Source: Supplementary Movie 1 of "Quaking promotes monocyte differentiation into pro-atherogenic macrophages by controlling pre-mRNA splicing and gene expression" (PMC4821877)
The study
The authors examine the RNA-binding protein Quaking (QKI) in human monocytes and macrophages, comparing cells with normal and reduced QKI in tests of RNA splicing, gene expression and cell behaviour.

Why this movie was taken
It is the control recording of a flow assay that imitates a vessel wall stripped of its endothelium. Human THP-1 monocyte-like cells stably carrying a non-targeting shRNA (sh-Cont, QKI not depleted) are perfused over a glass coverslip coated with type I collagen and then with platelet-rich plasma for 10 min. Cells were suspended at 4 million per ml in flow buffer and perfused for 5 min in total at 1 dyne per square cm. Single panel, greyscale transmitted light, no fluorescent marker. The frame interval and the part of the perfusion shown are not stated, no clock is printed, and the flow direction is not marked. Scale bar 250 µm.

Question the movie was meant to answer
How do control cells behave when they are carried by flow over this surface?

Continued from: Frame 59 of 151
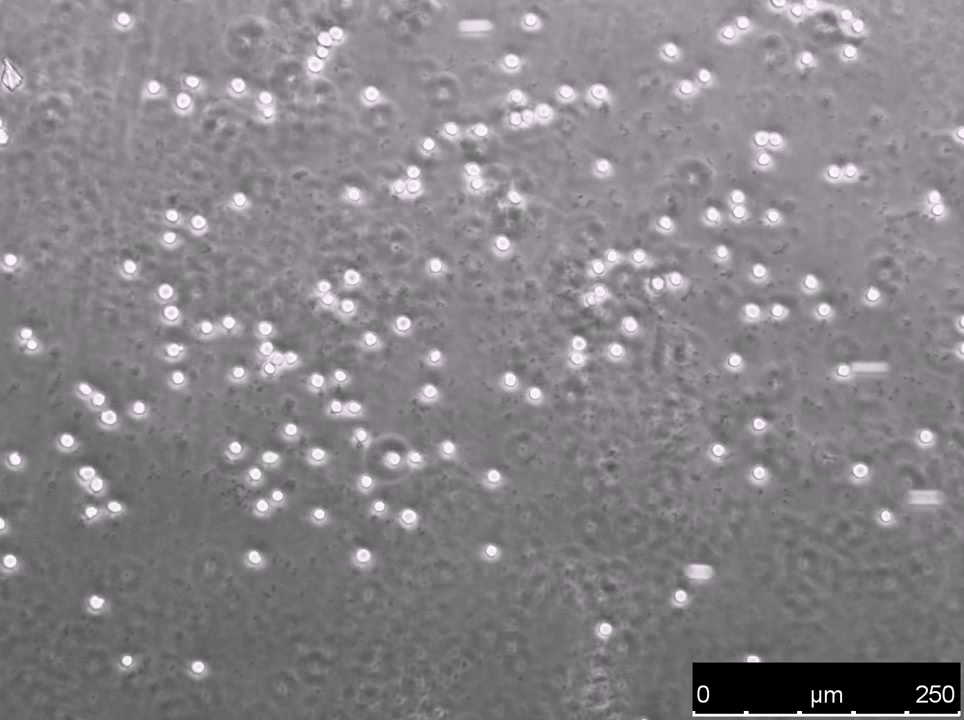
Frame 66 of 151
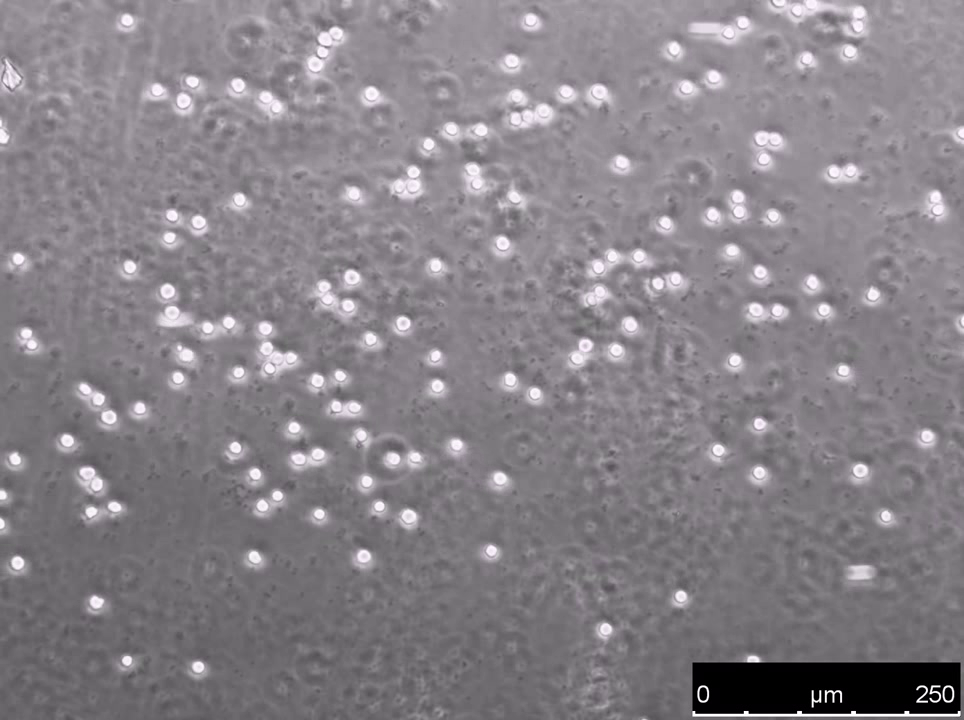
The stop-and-go THP-1 cell now moves almost like a free cell, with steps of about 71 and then 80 µm. It rolled about 10 µm per step at first and has sped up in stages, with brief pauses, so this release probably comes from a gradual loss of bonds rather than one sudden break. A declining number of receptors or a patch with fewer platelets could both do this.

The rest of the population mainly redistributes by slow rolling. At least eight cells creep about 6 to 10 µm and stay round, as expected when bonds break and re-form in near balance. The cell that slipped and recovered moves about 8 µm, then 20 µm, and ends almost touching a bound neighbour; whether that contact brakes it is open. In two close pairs, one member rolls while its partner holds.

Other streaking cells take steps of about 95 to 135 µm. One now overlaps a bound cell without visibly displacing it, but its next step is needed to tell passage from capture. A round cell enters at the upstream edge, while one at the downstream edge disappears, probably by leaving the field. Attached cells still show no obvious spreading, so firm holding here does not require it.

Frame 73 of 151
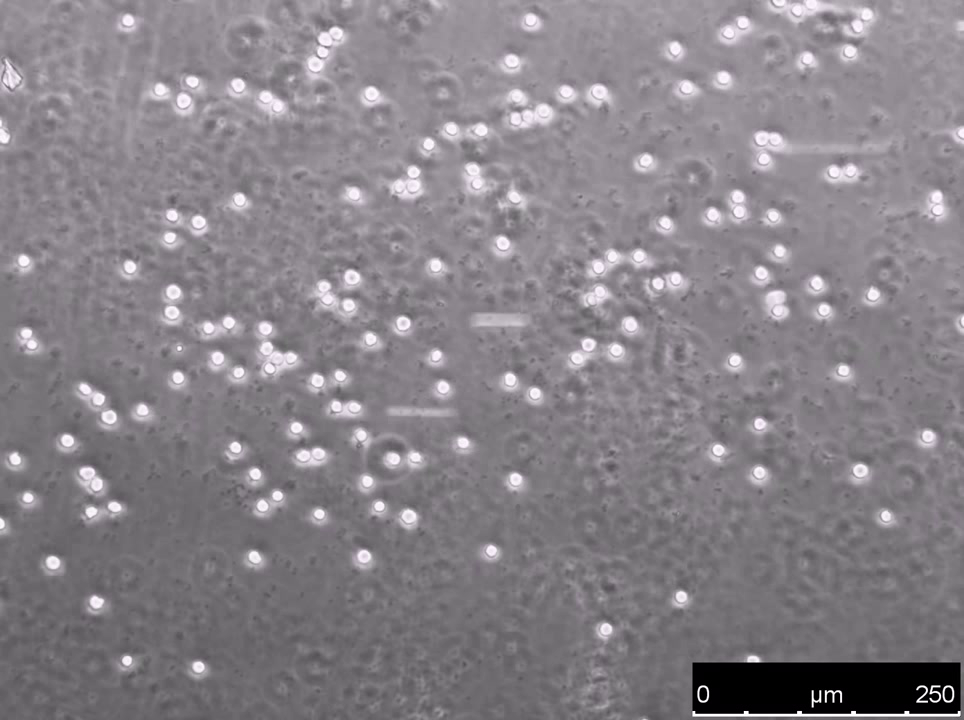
The overlap left open last time was passage, not capture: the streaking THP-1 cell continues about 135 and then 158 µm per step and leaves the bound cell in place. Two faster streaks, at about 240 and 480 µm per step, also stay uncaptured. Their wide speed range again fits transport at different heights in the shear gradient. The cell that had been losing its grip in stages takes one more step of about 80 µm and leaves the field, never recaptured.

Contact also fails to hold a cell already on the surface. The upstream member of one pair creeps up to its stationary partner, then swings around its side, smearing, while the partner keeps its grip. The partner probably acts as an obstacle here rather than an adhesive trap.

Rolling remains uneven. Two cells make quick advances of about 35 and 23 µm, then slow to roughly 10 and 6 µm, as if bonds failed and re-formed. Others instead speed up from about 6 to 18 µm, or from 13 to 20 µm. Most stay round and fixed, and no new capture is seen.

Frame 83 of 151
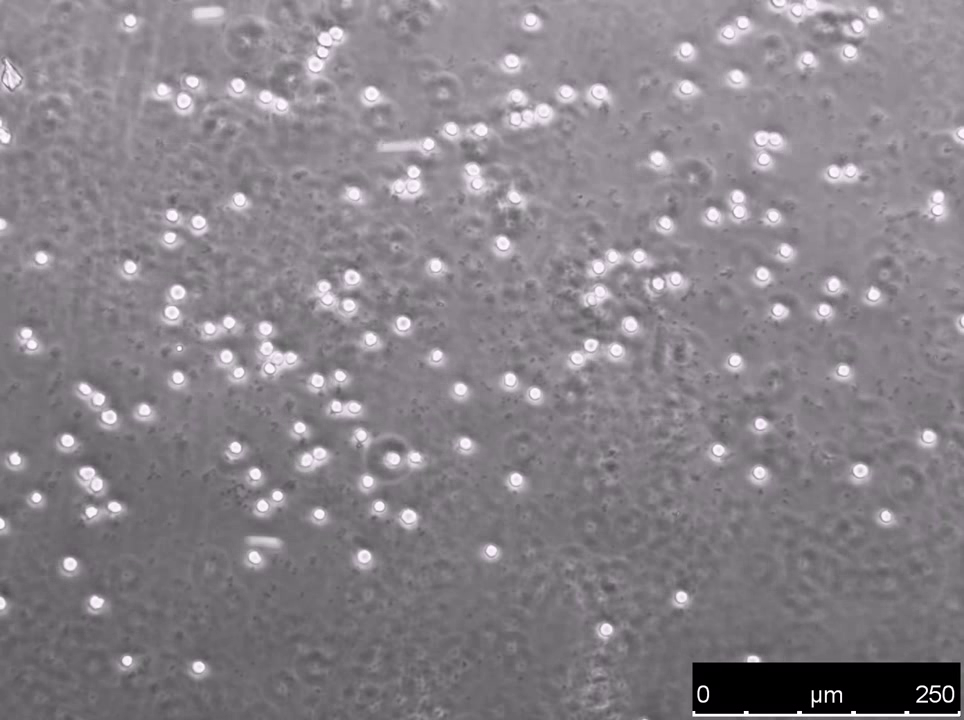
The THP-1 cell that swung around its partner now completes its release, so its smear last time was the start of letting go. It had been rolling and pausing on the surface since the first frame. It advances about 47 µm, passing between two bound cells, then about 75 µm past a third, with a lengthening streak, and then disappears, probably carried out of the field. Its last step matches that of the slowest streaming cell, about 78 µm, as expected for a cell moving free close to the surface. Probably its bonds failed in a cascade, each loss loading those remaining, and this was quicker than the staged release seen just before. Three close neighbours neither recapture it nor give way.

Other streaking cells move about 120 to 235 µm per step. One has just reached a bound cell; passage or capture is open.

Several round cells creep about 8 to 17 µm over the whole interval, while most hold. Round cells entering at the upstream edge partly offset the loss.

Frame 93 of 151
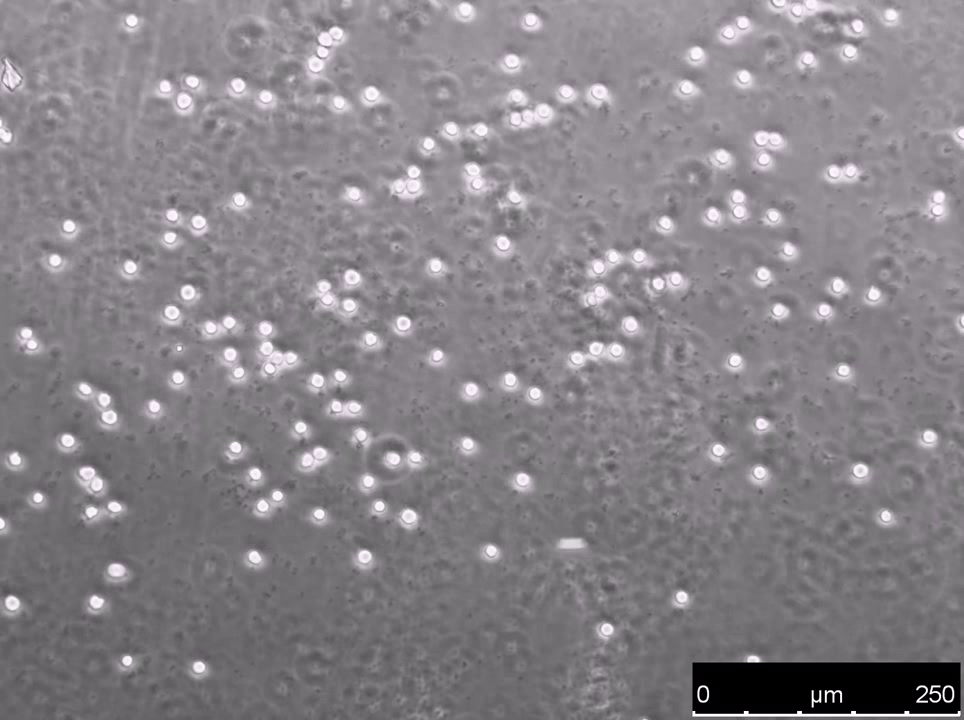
The THP-1 population now gains grip: two moving cells brake in open space. One streaking cell makes steps of about 90 µm, then only about 55 µm, and ends nearly round with no bound cell within several diameters. Another, entering at the upstream edge, slows from about 32 to 27 to 4 µm and rounds up. Both fit direct tethering to the platelet-collagen surface, probably by selectin-type bonds; firm arrest is not yet shown.

The approach left open last time was passage: that cell continues at roughly 180 to 190 µm per step. Another streaking cell slows from about 105 to 80 µm after overlapping a bound cell, perhaps by brief contact, while the bound cell holds.

Rolling stays jerky. One cell jumps about 45 µm, smearing, then advances only 14 µm and sharpens; another alternates smeared and round. One member of a pair rolls away while its partner stays. Most cells hold, and none clearly detaches.

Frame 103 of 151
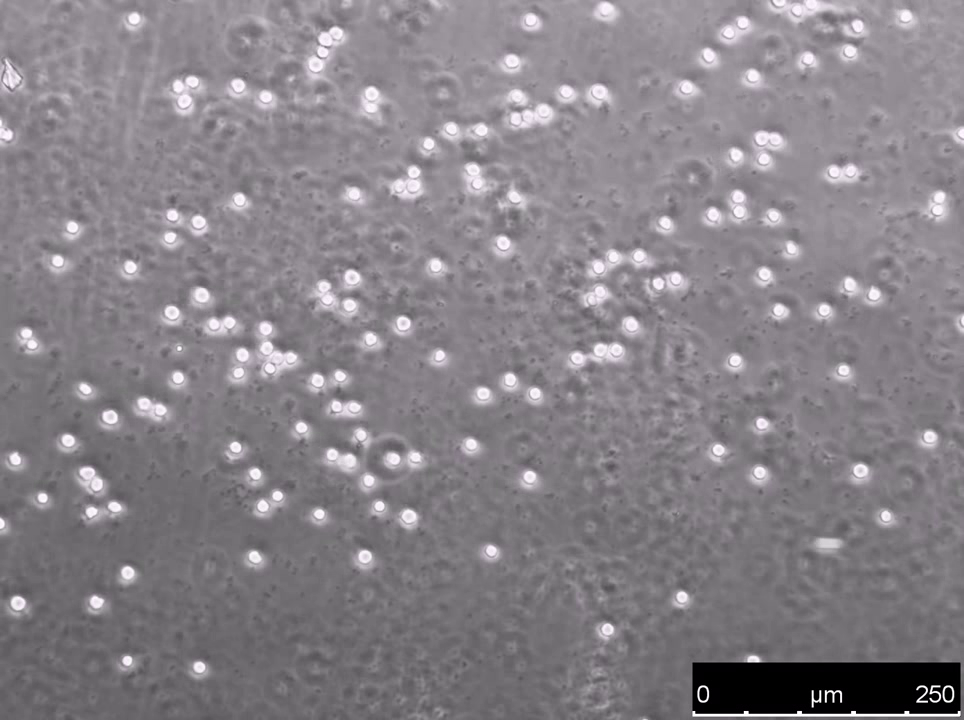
The THP-1 cells now regroup by rolling into one another, without clear detachment. The middle cell of a trio holds at first, then leaves, covers about 38 µm in two jumps and ends touching a bound cell that barely moves. Another advances about 30 µm and tucks in beside a bound neighbour. Clusters can therefore form on the surface by rolling as well as by direct capture, though lasting contact is not yet shown.

The two recent brakers in open space part ways. The one that entered at the upstream edge now shifts no more than about a micrometre per step, so its capture holds. The other speeds up again, passes a bound cell and covers about 130 µm unevenly (about 46, 59 and 27 µm), so it was slowed rather than held. The cell that alternated between smeared and round moves about 11 µm, rounds and then hardly shifts.

Contact still does not guarantee grip: the rear member of one pair swings round its partner and overtakes it, smearing, while the partner advances only about 11 µm. The streaking cell slowed by overlap stays near 80 µm per step, so it has probably settled into slower flow near the surface rather than paused on a brief bond. About ten others creep roughly 10 to 13 µm.

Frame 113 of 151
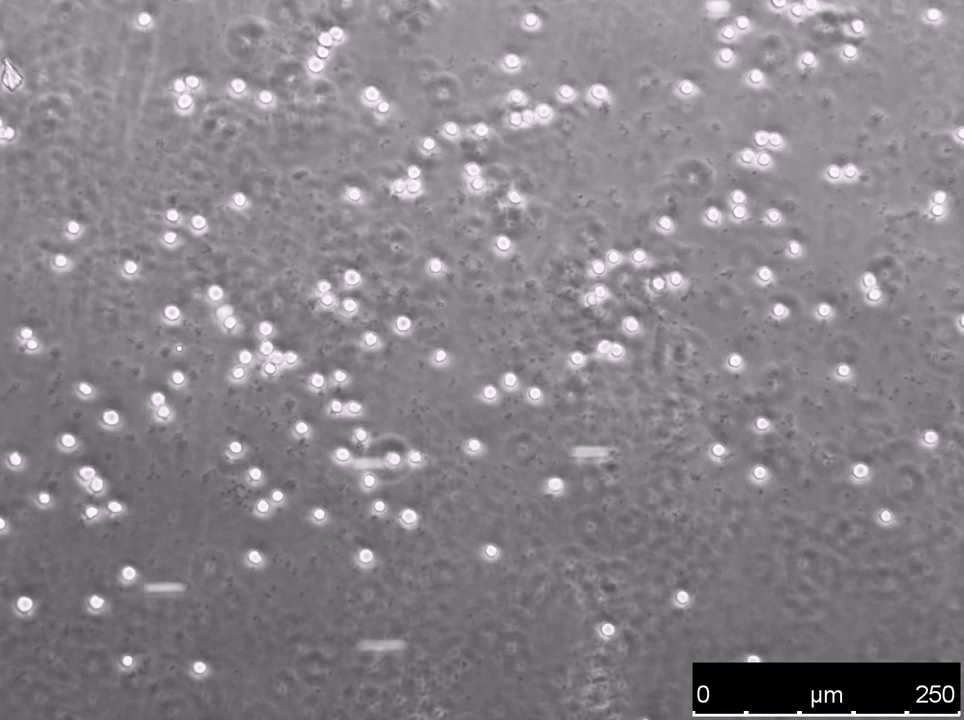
The THP-1 cells now lose grip at two sites, including a full detachment. The cell that overtook its partner smears after about 26 µm, then becomes a streak beyond two bound cells, with further steps of about 70 and 130 µm. It had rested beside that partner through several earlier time points. It has reached the speed of the streaming cells, as expected if the remaining bonds failed in succession. Neither bound cell stopped it, and its former partner only creeps about 8 µm. The cell that had braked in open space and sped up again, near the edge of the chamber view, goes from about 10 µm to 41 and 52 µm, smeared: it is probably sliding on few bonds rather than free.

Contact again has mixed outcomes. One cell rolls about 19 µm, meets a bound neighbour and nearly stops, while the rear member of another pair holds, then swings round its fixed partner and smears.

Other streaking cells keep 120 to 160 µm per step, uncaptured. Most bound cells hold, round and unspread.

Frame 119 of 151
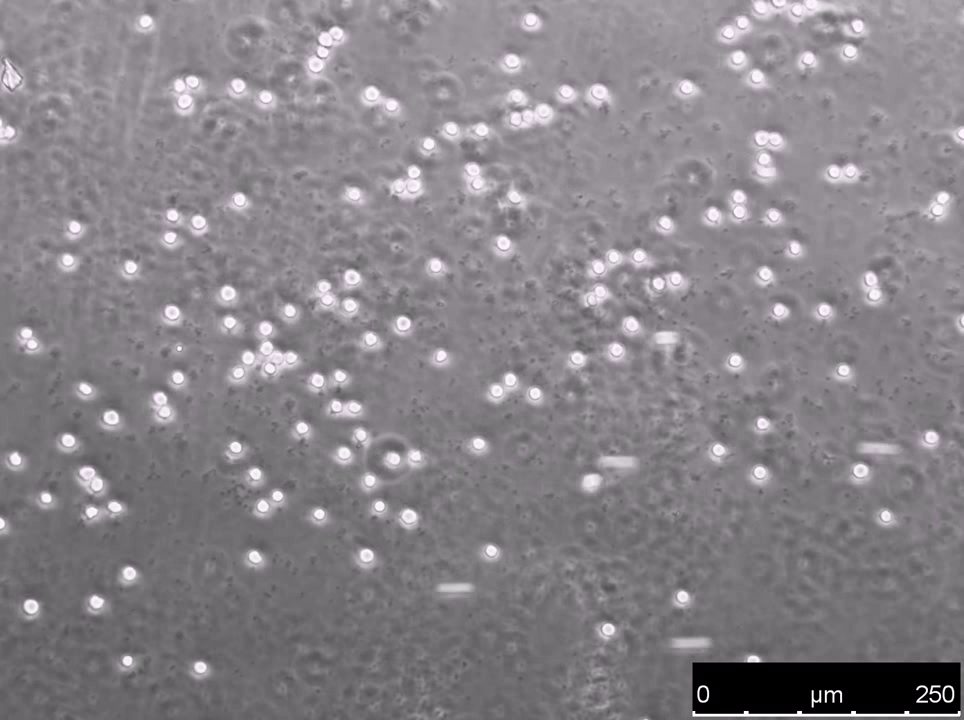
The THP-1 cells now show that the same loss of grip can end in release or in recovery. The cell that was released and recaptured earlier, and has since crept along the surface into a new pair, loses its hold again: it swings past its fixed partner, squeezes between it and another bound cell in a step of about 23 µm, then covers about 36 µm as a short streak. It is still slower than free cells, so its bonds are probably failing in succession rather than all gone. One cell thus switches state repeatedly, so grip is not a fixed property of a cell. By contrast, the cell that swung round its partner last time jumps about 56 µm, then moves only 6 µm and rounds up just past a bound cell, so it probably formed new bonds. The sliding edge cell also brakes, to about 22 and 18 µm, on reaching a bound group.

Elsewhere, one cell accelerates from about 13 to 20 µm and smears, and another rear member wraps round its stationary partner. Streaking cells, including the one that detached earlier, keep about 110 to 150 µm per step; one overlaps a bound cell and continues, leaving it in place. Most cells hold.

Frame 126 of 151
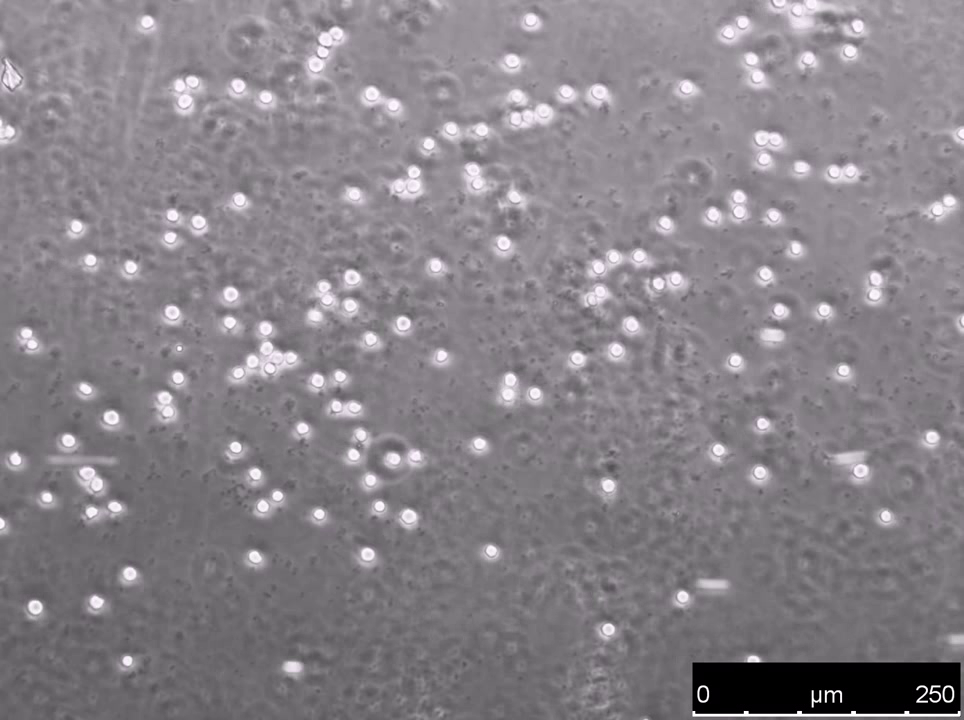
The THP-1 cells again diverge after losing grip, and one long-held cell lets go. An isolated cell that had moved less than about 5 µm since the first frame suddenly takes steps of about 32 and 55 µm with a growing smear. No cell is seen touching it at the time, so its own bonds probably failed together; even steady holding can end abruptly.

The cell that squeezed out of its pair covers about 55 µm, then about 44 µm, with a shorter smear. It is still slower than free cells, so its release is not complete and some brief bonds may still be braking it. A smeared cell in open space recovers, moving about 14 µm, then 2 µm, and rounding up.

One streaking cell now tilts as it passes two bound cells and shifts sideways by a few µm, yet keeps steps of about 110 and 103 µm while they hold. It probably travels at the level of bound cells and is steered around them. Height therefore cannot explain every failed capture; brief contact or too few bonds may also be limiting.

A cell leaves its partner and rolls about 34 µm toward another pair. Most cells hold.

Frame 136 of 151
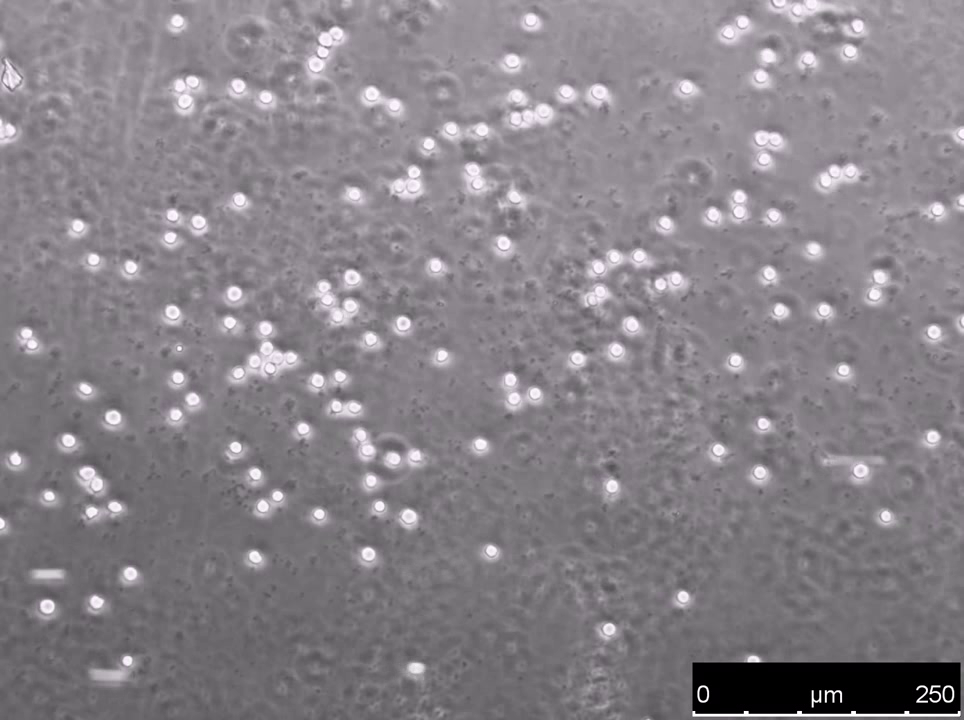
The THP-1 population mainly regains grip: both short-smeared cells from last time brake, so neither was committed to release. The cell that squeezed out of its pair covers about 55 and 67 µm, then only 30 µm, and ends round and sharp; the one that had held since the first frame goes from about 59 to 49 to 8 µm. The second has no bound cell nearby, so new bonds to the platelet-collagen surface probably stopped it, though its slight smear suggests it still slips. By contrast, the edge cell that had braked at a bound group slides on by about 65 µm per step, twice, and leaves the field.

Slow rollers also settle into groups. The cell heading for a pair takes steps of about 12, 9 and 5 µm, meets the rear member and edges round its side while the pair holds. In another pair, one member moves ahead about 18 µm, then 7 µm, and nearly stops.

Grip also fails abruptly: two nearly still cells jump about 16 and 23 µm. One of these is the cell captured near the upstream edge earlier, which had hardly moved through many time points. Streaking cells keep steps of about 115 or 240 µm, uncaptured.

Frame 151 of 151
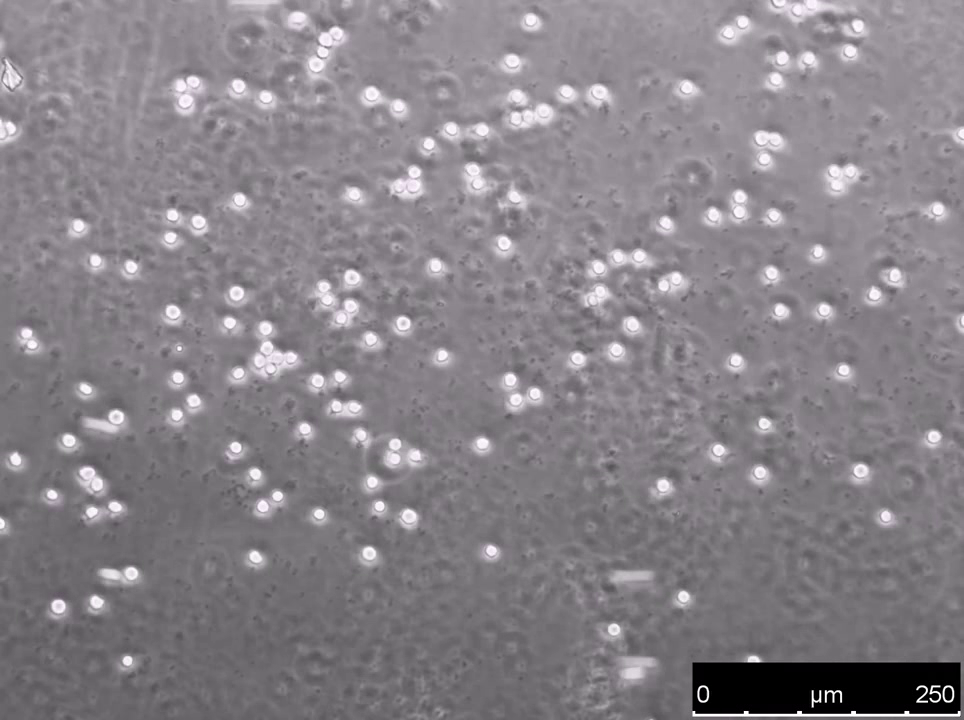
The THP-1 population ends mostly held, still round and unspread, while a minority continues to exchange grip. A cell leaves its neighbour, covers about 26 µm, mostly in two jumps, and docks against a bound pair, where it barely moves. A cell that had stopped for several steps rolls again, about 10, 9, 12 and 18 µm per step, so it had slowed without arresting. The cell captured earlier near the upstream edge speeds up from about 24 to 31–33 µm and smears, as its bonds probably fail.

The long-held cell that let go and then braked in open space also slips on, by about 45, 30 and 35 µm, before a streaking cell catches up and lies beside it. Both then cover about 95 µm, the streaking cell having slowed from about 130 µm, so the collision may have broken the slow cell's remaining bonds. Another streaking cell accelerates from about 97 to 150 µm per step after overlapping a bound cell, as if riding over it into faster flow. A third has just reached a bound cell, outcome unseen.

Control cells thus combine durable holding with reversible rolling and selective capture; receptor identity and QKI's contribution cannot be read from this movie alone.

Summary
The assay pits flow drag against adhesion of THP-1 cells to a platelet-collagen surface. In other work, P-selectin–PSGL-1 bonds support rolling and integrins support arrest, but no receptor is identified here. The file shows only 46 different images, each held for about three frames; steps are given per new image.

About 150 cells are attached at frame 1 and at the end, round and without visible spreading. Roughly seven in ten of the first cells shift less than 4 µm throughout. A minority roll, often jerkily, as bonds presumably break and re-form unevenly. Streaming cells mostly pass uncaptured. One pair member detaches by frames 23–26 and is recaptured by 36. Cells arriving at the upstream edge tether by 46 and 93. Releases are staged in one roller (36–69) and quick in others (73–83, 99–116); other slipping cells recover (59, 119, 136). Attachment is thus a mostly stable population with continuing exchange at its margins.

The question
Control cells adhere well under flow: most hold firmly, some roll or stop and go, a few are captured and a few release. Frames 1, 59 and 149 show the persistent population; 36, 46 and 93 show capture; 23–33 and 73–83 show release.

The movie answers the question partly. It does not show first accumulation, because the surface is already populated. Other work at this shear counts cells slower than 250 µm/s as rolling (PMC5663538). Many streaming cells here advance 100 to 165 µm per image, so the clip probably lasts under half a minute, and holding is shown only for that long. Receptor dependence is not tested. In the matched recording of QKI-depleted cells, about 75 cells are attached at the start and only about a quarter could be followed staying in place. This fits a role for QKI in holding, but it is one field each, and the platelet mottling looks sparser there.

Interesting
1. One cell runs the whole cycle: it leaves a trio, docks, releases, travels about 350 µm, is recaptured (36), creeps into a new pair, slips out (116) and brakes again (136). Grip is therefore probably a changing state rather than a fixed cell property. The track is clear, the cause a guess. Fast imaging with PSGL-1 or integrins blocked would separate receptor turnover from platelet patchiness.

2. Bound neighbours are inconsistent traps. Cells dock beside them (103, 149), yet others swing round and leave (73–83, 99–116). Each cell's grip on the surface may matter more than cell–cell adhesion; I am moderately confident. Tracking many encounters, with PSGL-1 or L-selectin blocked, and comparing with bound inert beads would test it.

3. Long holding can fail without a visible blow. A cell that barely moved from frame 1 to 119 jumps 32 and 55 µm with nothing touching it, brakes at 136, slips again, and only then is struck by a streaming cell (146). A streak that passed beside it at 109 did not move it. Catastrophic loss of a few shared bonds is likely but unproven; imaging membrane tethers, whose breakage makes rolling neutrophils jump (PMC4928115), would test it.

